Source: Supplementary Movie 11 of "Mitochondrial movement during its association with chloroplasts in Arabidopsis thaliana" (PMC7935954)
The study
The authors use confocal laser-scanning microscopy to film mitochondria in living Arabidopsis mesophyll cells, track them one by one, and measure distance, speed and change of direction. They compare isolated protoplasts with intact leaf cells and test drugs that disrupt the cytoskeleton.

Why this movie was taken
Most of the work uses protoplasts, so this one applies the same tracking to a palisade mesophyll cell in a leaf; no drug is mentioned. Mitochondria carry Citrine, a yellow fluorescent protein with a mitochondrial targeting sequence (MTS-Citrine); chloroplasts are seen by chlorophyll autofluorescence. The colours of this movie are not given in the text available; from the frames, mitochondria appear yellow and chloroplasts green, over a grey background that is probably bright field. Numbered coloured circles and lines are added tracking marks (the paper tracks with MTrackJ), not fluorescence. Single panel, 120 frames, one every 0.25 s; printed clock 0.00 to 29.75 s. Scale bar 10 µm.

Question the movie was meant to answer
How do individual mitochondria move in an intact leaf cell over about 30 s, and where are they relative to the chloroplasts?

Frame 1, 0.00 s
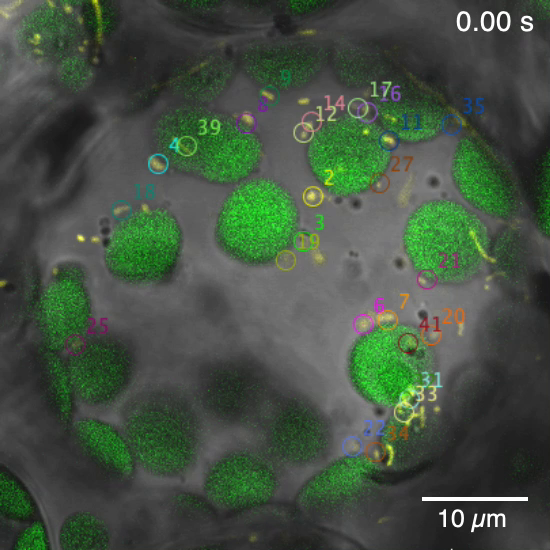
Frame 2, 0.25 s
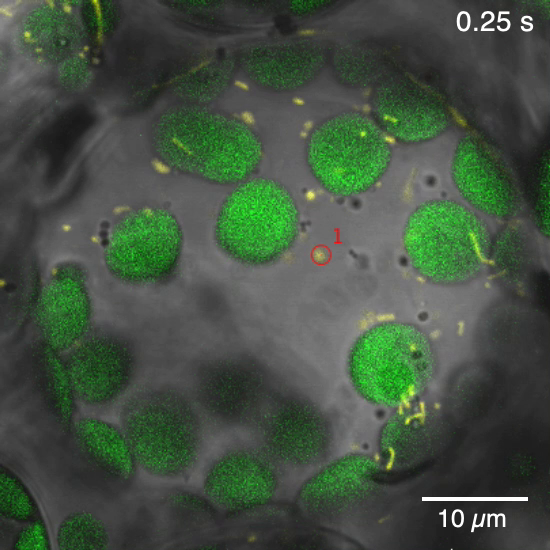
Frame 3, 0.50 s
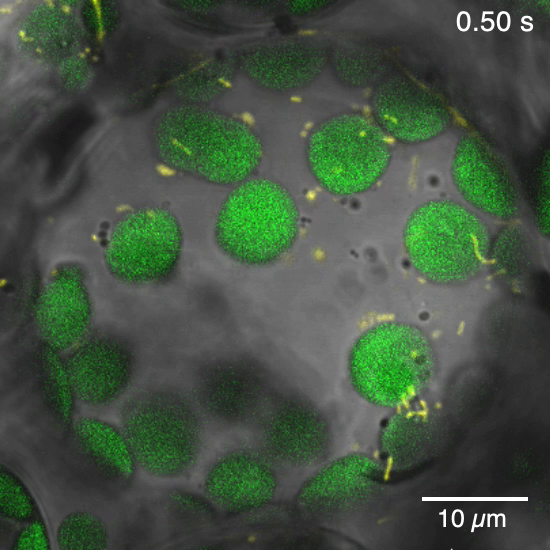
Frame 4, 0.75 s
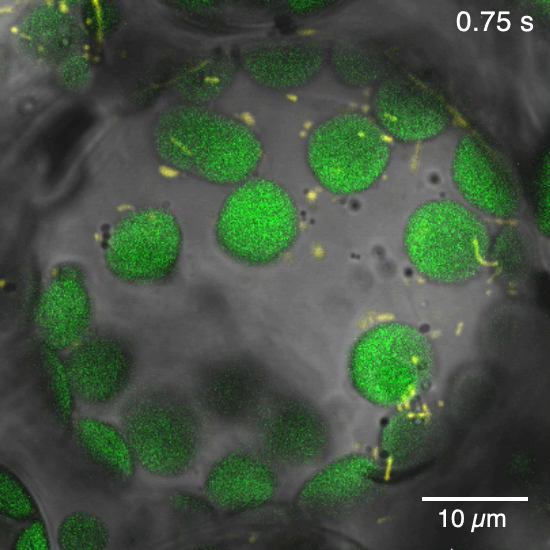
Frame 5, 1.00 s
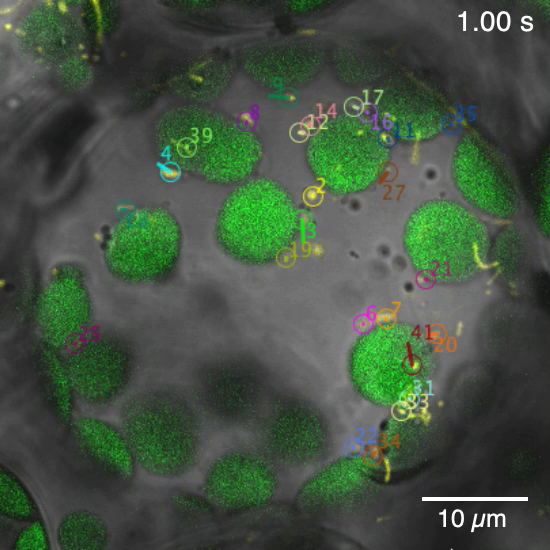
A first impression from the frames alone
A rod-shaped mitochondrion appears to pivot in place over a chloroplast face for the whole movie. Seen: 39 stays within about 1 µm for 30 s while neighbours travel several µm. Its visible rod lies obliquely at 0-7 s, stands at a different angle at about 9-12 s, and seems oblique again late on. The notes do not discuss it. Inference: one end may be held while the other swings, which makes 39 a better candidate for a real chloroplast-mitochondrion tether than mitochondria that merely pause at margins. A rod tilting in depth, or trapped between the chloroplast and the plasma membrane, would look similar.

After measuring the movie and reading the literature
One mitochondrion turns, bends and drifts over a chloroplast
In one living leaf cell, one rod-shaped mitochondrion stays over a single chloroplast for 30 seconds while it swings by about 45 degrees, bends and partly swings back, but the movie does not show that one end is held in place.

What is missing comes first. A held end needs clean tip tracks without overlays, and a tether needs z-stacks, a contact reporter or a pulling test. None is available, and turning away from chloroplasts was not measured as a comparison. Everything below rests on one rod in one cell.

The turning is real. Mitochondrion 39 is one continuous rod, about 2.4 µm long, over the oval chloroplast. Its axis holds at about 35° for 6.5 s, swings to about 80° by about 11 s, stays near there for some 10 s, then partly returns. Early scatter is 3°, drift is at most 0.3 px, and 5 of 5 elongated objects in the fixed cell change by 1-3° net. Length in the plane hardly changes during the swing, so tilt in depth is unlikely to be the main cause, though late dimming allows some.

The held end is not supported. In the first swing the upper tip moved about 1.6 µm and the lower 0.7-0.8 µm. The quietest zone lay in the lower third, and an automatic trace of the whole movie gives the same zone (0.3 µm). This goes against my reading, but the late part of that trace is spoiled by the tracking dot, and any turn plus shift has a quiet point. Supplementary Fig. 8a, apparently the last frame, shows the rod without the dot. By hand mapping, its tips ended about 1.4 and 1.2 µm from where they began, and the lower tip moved about 0.9 µm after the plateau. The growing dot hid this and makes the end look pinned. A broad or sliding contact, or trapping in thin cytoplasm, both remain possible.

Other movies give limited support. Reorientation over a chloroplast is clear by eye in 1 of 3 live movies judged (untreated Movie 10). In cytochalasin Movie 7 one of two rods shifted about 12°, and Movie 8 shows little by eye. An actin role is a hint only.

The paper holds the main behaviour: wiggling in place on chloroplasts, this movie cited for it, a continuous-association trail at this rod, and a suggested tether; a reviewer raised tethering too. It tracked centroids; turning and bending are not discussed in the passages read. Several main figures were not opened. A review opened here notes that closeness and duration cannot prove a contact.

Verdict: a sound observation of turning in one rod, an unsupported reading of a pivot, and a small addition to known wiggling.

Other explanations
1. Tether at one end or a point hinge (about 12%). For: quiet zone in the lower third, 0.31-0.44 µm. Against: any planar turn plus shift has a low-motion point; the lower tip moved 0.7-0.8 µm in the first swing and about 0.9 µm later by hand mapping. A broad or sliding contact is not excluded.
2. Tilt in depth as main cause (about 10%). For: the upper part dims from about 42 to 23 units, with bleaching not separated; the pinhole was widened. Against: in-plane length stays about 2.3-2.7 µm through the swing.
3. Trapping in thin cytoplasm between chloroplast and membrane. Fits equally well; a form of the best reading, untestable in one focal plane.
4. Different mitochondria in turn, drift or noise (under 3%). Against: continuous rod, drift at most 0.3 px, fixed control.
5. Label effect: the growing static dot over the lower part makes that end look pinned. Seen as a contributor to the impression.

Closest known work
Nearest: PMC7935954 (source; passages, the figures listed and supplement text opened). Same: this cell, confined wiggling on chloroplasts, and a suggested tether. Left as new: rod-axis turning, bending and tip motion in 1 rod.
PMC13012880 (passages opened): cites the source for wiggling near chloroplasts; no pivoting in those passages.
PMC7218140 (passages opened): proximity and duration cannot prove a functional contact; force or exchange tests are needed.
PMC4809892 (search result only): optical tweezers for contact-site tethers.
PMC9802074 (abstract opening only): static 3D electron microscopy of mesophyll organelles.
PMC5638882 (abstract opening only): rotation of gold nanorod cargo in live cells; different object.

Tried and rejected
Automatic centreline tracing over the whole movie fails in scattered frames and from about frame 86 as dot and labels merge with the rod; its late quiet point is reported above but not relied on. First and last frames of a check rejected (circle, '2' label). Movie 10: three of four rods lost by the tracker, so it is scored by eye. Fixed Movie 9: angles of 4 small objects under 1 µm (ranges 41-593°) are meaningless; one accepted object looks like two touching mitochondria. Apparent lengthening beyond 3 µm after frame 105 is label contamination; the panel gives about 2.4 µm. Not done, no calls left: turning of mitochondria away from chloroplasts, registration of the panel to frame 120.

